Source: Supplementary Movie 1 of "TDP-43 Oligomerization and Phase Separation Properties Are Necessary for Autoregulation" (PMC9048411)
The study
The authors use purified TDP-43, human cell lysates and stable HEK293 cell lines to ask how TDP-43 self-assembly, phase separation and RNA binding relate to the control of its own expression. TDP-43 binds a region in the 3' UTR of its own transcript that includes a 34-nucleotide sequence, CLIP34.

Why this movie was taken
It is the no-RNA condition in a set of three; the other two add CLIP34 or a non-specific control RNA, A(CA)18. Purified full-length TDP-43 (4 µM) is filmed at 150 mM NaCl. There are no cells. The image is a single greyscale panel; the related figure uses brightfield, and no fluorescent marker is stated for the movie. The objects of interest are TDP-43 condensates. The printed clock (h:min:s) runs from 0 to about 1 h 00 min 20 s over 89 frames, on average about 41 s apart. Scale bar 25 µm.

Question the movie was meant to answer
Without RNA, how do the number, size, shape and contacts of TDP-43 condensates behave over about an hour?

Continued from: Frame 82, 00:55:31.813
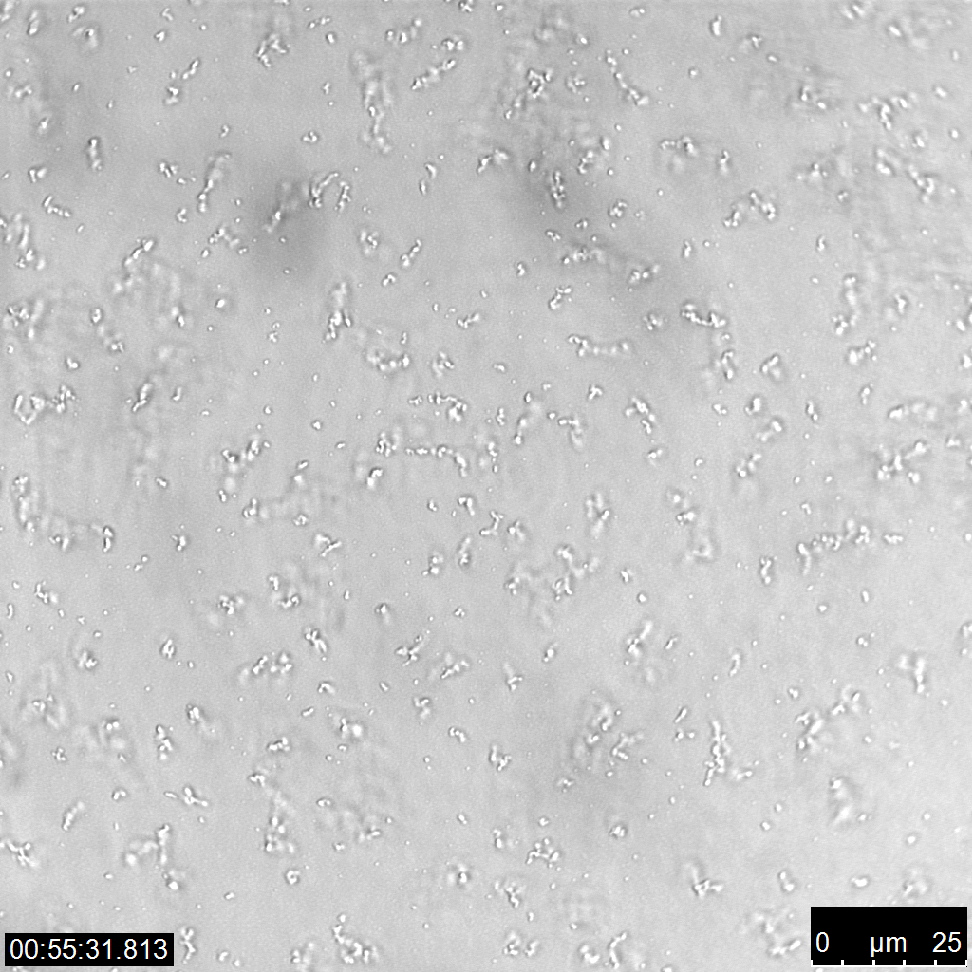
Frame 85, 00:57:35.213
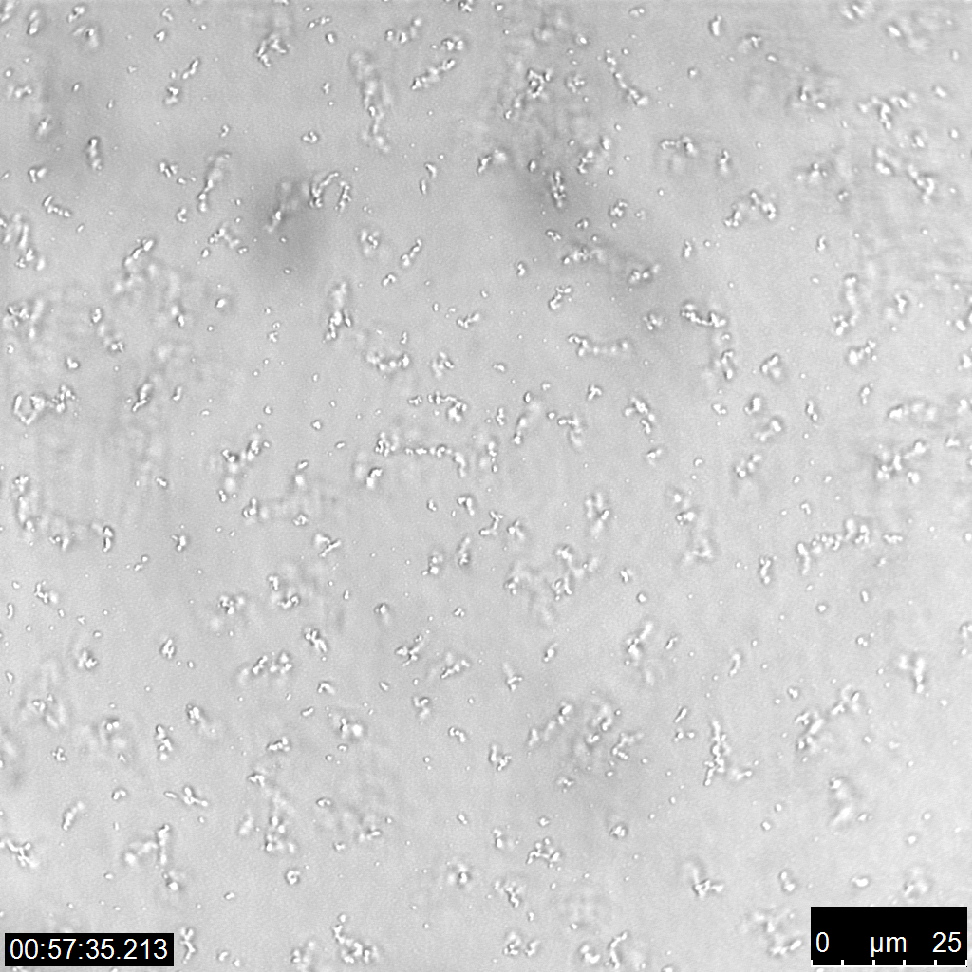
TDP-43 clusters are still arriving preformed at 57 minutes, but only a few land in these two minutes. The clearest is a knobbly chain about 9 µm long beside the partly raised cluster in the lower part of the field, just right of centre. It was a blurred body above the surface after the first 41 s, came into focus by 82 s, and then nearly held its outline for the next 41 s. It was probably assembled in suspension, since its lobes were already joined when it sharpened. A narrow gap still separates it from its neighbour, so this is delivery next to a resident rather than proven capture.

In the lower left, a small lobed body lies close to a branched resident in the last view. It is soft in focus, and a similar blur lay several micrometres away 41 s earlier, so it is probably still drifting and has not clearly attached. Nearly everything else, including the beaded bridge and the central bent rod, is unchanged, so settled TDP-43 still shows neither rounding nor visible coarsening between arrivals.

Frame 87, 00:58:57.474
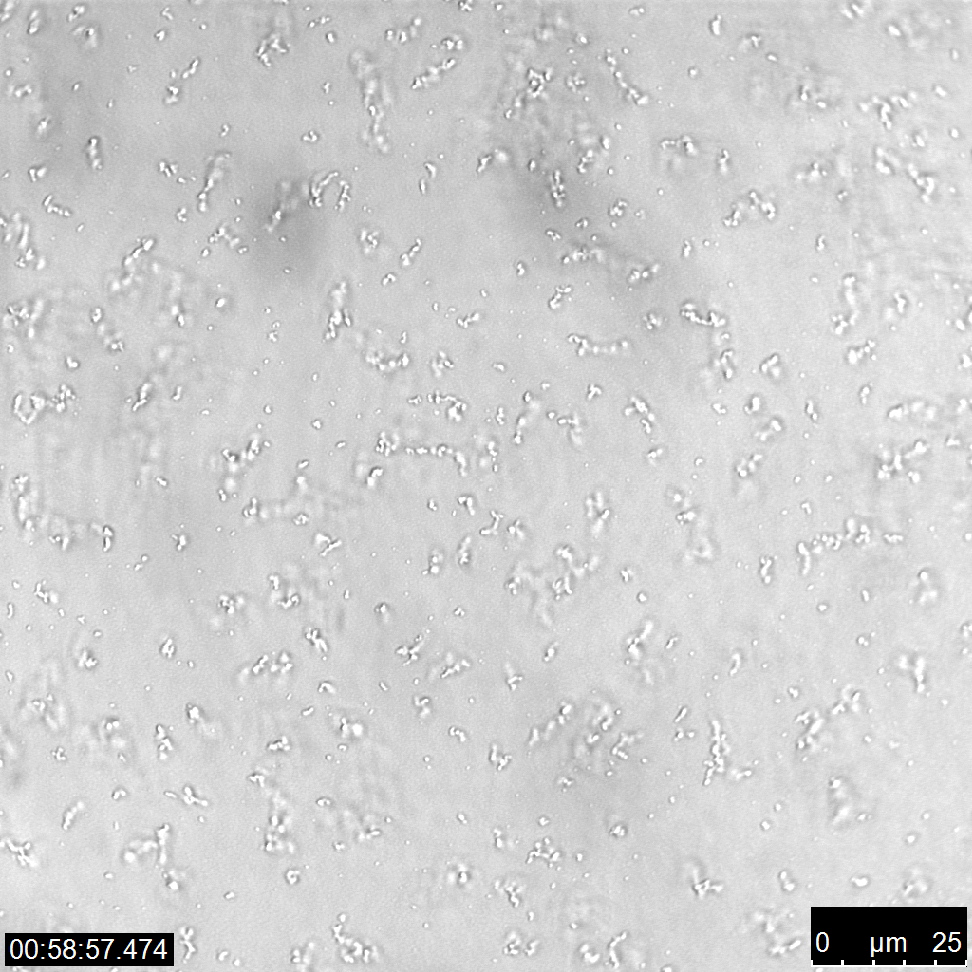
TDP-43 delivery has nearly stopped again, and the settled assemblies barely change without it. The one large addition is a lobed cluster about 5 to 6 µm long near the right edge, below the long beaded chain. It was a blurred body over a gap between residents after the first 41 s and settled there within the next, already multi-lobed and still soft at one end. It was therefore probably built in suspension, since local growth from dissolved protein would hardly build several joined lobes that fast. It touches no large neighbour, so this is arrival rather than capture. The small body that lay close to the branched resident in the lower left has gone, so it was passing and never stuck.

The chain that landed in the previous interval keeps its outline and the narrow gap beside it. The beaded bridge and central bent rod are also unchanged, and small condensates persist near large clusters. Protein-protein contacts without RNA therefore still hold lobes together without visible rounding or coarsening.

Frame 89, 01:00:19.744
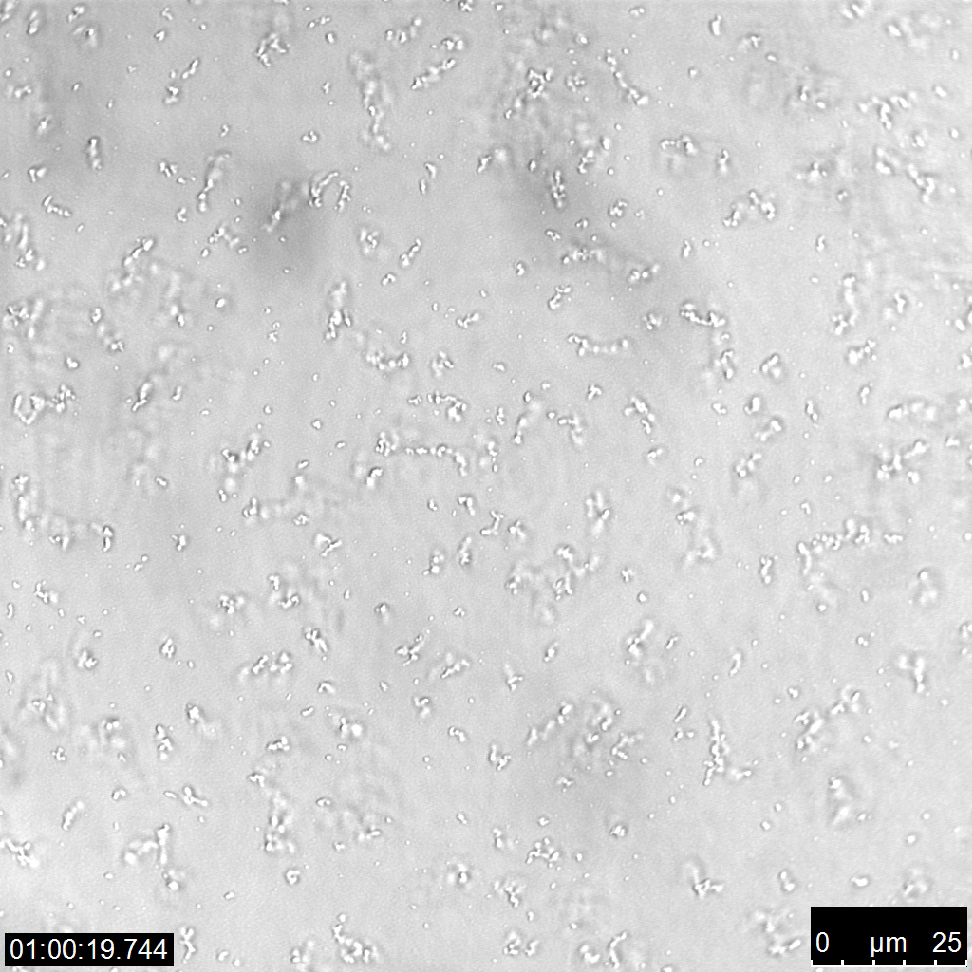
TDP-43 ends the hour with its settled assemblies nearly static while a little material still arrives. The clearest addition is a soft-focus, lobed body about 5 µm long below the left end of the long beaded chain on the right. A faint haze about 10 µm away, 41 s earlier, was probably the same body drifting and sinking, and its contact with the chain is unproven.

The latest arrival near the right edge, the beaded bridge and the raised arms keep their outlines, and the lower left is essentially unchanged. The central bent rod has outlasted the whole hour without rounding, still about 5 µm long, and small condensates persist beside large clusters. Without RNA, then, TDP-43 condensates stick into stiff, branched networks that grow by capture, with no visible fusion or coarsening. Similar chains that cluster without fusing have been reported for full-length TDP-43 without RNA (reviewed in PMC12930980). Gel-like C-terminal contacts are a likely cause. Surface pinning alone is less likely, because in a companion movie that appears to be filmed the same way, touching droplets merge and round up on the surface, though a different grip on the surface remains possible.

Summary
Purified TDP-43 had already demixed when the clock started: most condensates were single, roughly round bodies of about a micrometre or less, alongside a few short chains. With no RNA for its RRMs to bind, growth must rest on protein-protein contacts, probably largely between C-terminal domains. From 2 min, lobed clusters settled from the solution above, many already joined, so sticking also happened in suspension. By about 10 min, newcomers were branched and 7 to 10 µm long, and at 11:39 one came down between two residents, spanning them in a chain about 15 µm long, though its middle was still raised. By 17:49, some assemblies held raised arms that kept their outline for minutes. Most later growth came in whole pieces, often within 41 to 80 s, after which clusters held their shape. Delivery came in bouts: a surge at 15 to 18 min, a quiet stretch from about 23 to 26 min, a lull around 46 min, a new beaded bridge by 47:18, and only a few arrivals near the hour. The central bent rod never rounded, and small condensates persisted beside large clusters.

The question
The movie answers this partly. Shape and contacts are clear: condensates adhere into lobed chains and branched networks without visible rounding, as the bent rod (about 5 µm long at both 0 and 1:00:19) and the chains that persist from 11:39 and 30:09 show. Cluster size rises from mostly about a micrometre to 10 µm or more, mainly by capture; individual lobes show no clear growth. Clusters at least 5 µm long in the imaged plane rise from 2 at the start to about 36 at 11:39 and 53 at 17:49, then more slowly to about 90 at 1:00:19. Total number remains unknown because settling feeds this plane, focus affects how single bodies look, and nucleation preceded filming. Solid-like contacts cannot be separated from very slow fusion. Surface pinning alone is less likely: in a companion movie of the set, which from the file order is probably the CLIP34 condition, touching droplets merge and round up on the surface over roughly 10 to 20 min. This movie alone cannot show what RNA changes, but that contrast fits reports that RNA or DNA oligonucleotides let full-length TDP-43 form liquid droplets, while the pure protein tends to form chains and clusters that do not fuse (reviewed in PMC12930980).

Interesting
First, lobes stay near a micrometre while clusters grow tenfold. Condensates may stop growing and harden before they stick, leaving little exchange of molecules. I am fairly confident of the pattern, less so of the cause. FRAP, or mixing two differently labelled TDP-43 pools at different ages, would test it.

Second, some clusters swung or tipped soon after landing, then held still (for example in the lower left and upper right between 26 and 30 min). Contacts may begin as hinges and stiffen, or the surface may simply gain grip. Confidence is moderate that they turned, low on why. Optical tweezers measuring contact stiffness against age, with passivated glass as a control, would separate these.

Third, open branches and raised arms resemble irreversible cluster-cluster aggregation. Confidence is moderate, because projection hides gaps and depth. Three-dimensional imaging could measure fractal dimension, and dilution, higher salt or 1,6-hexanediol could show whether the bonds reverse. Varying chamber height would show how far settling sets the apparent growth rate.

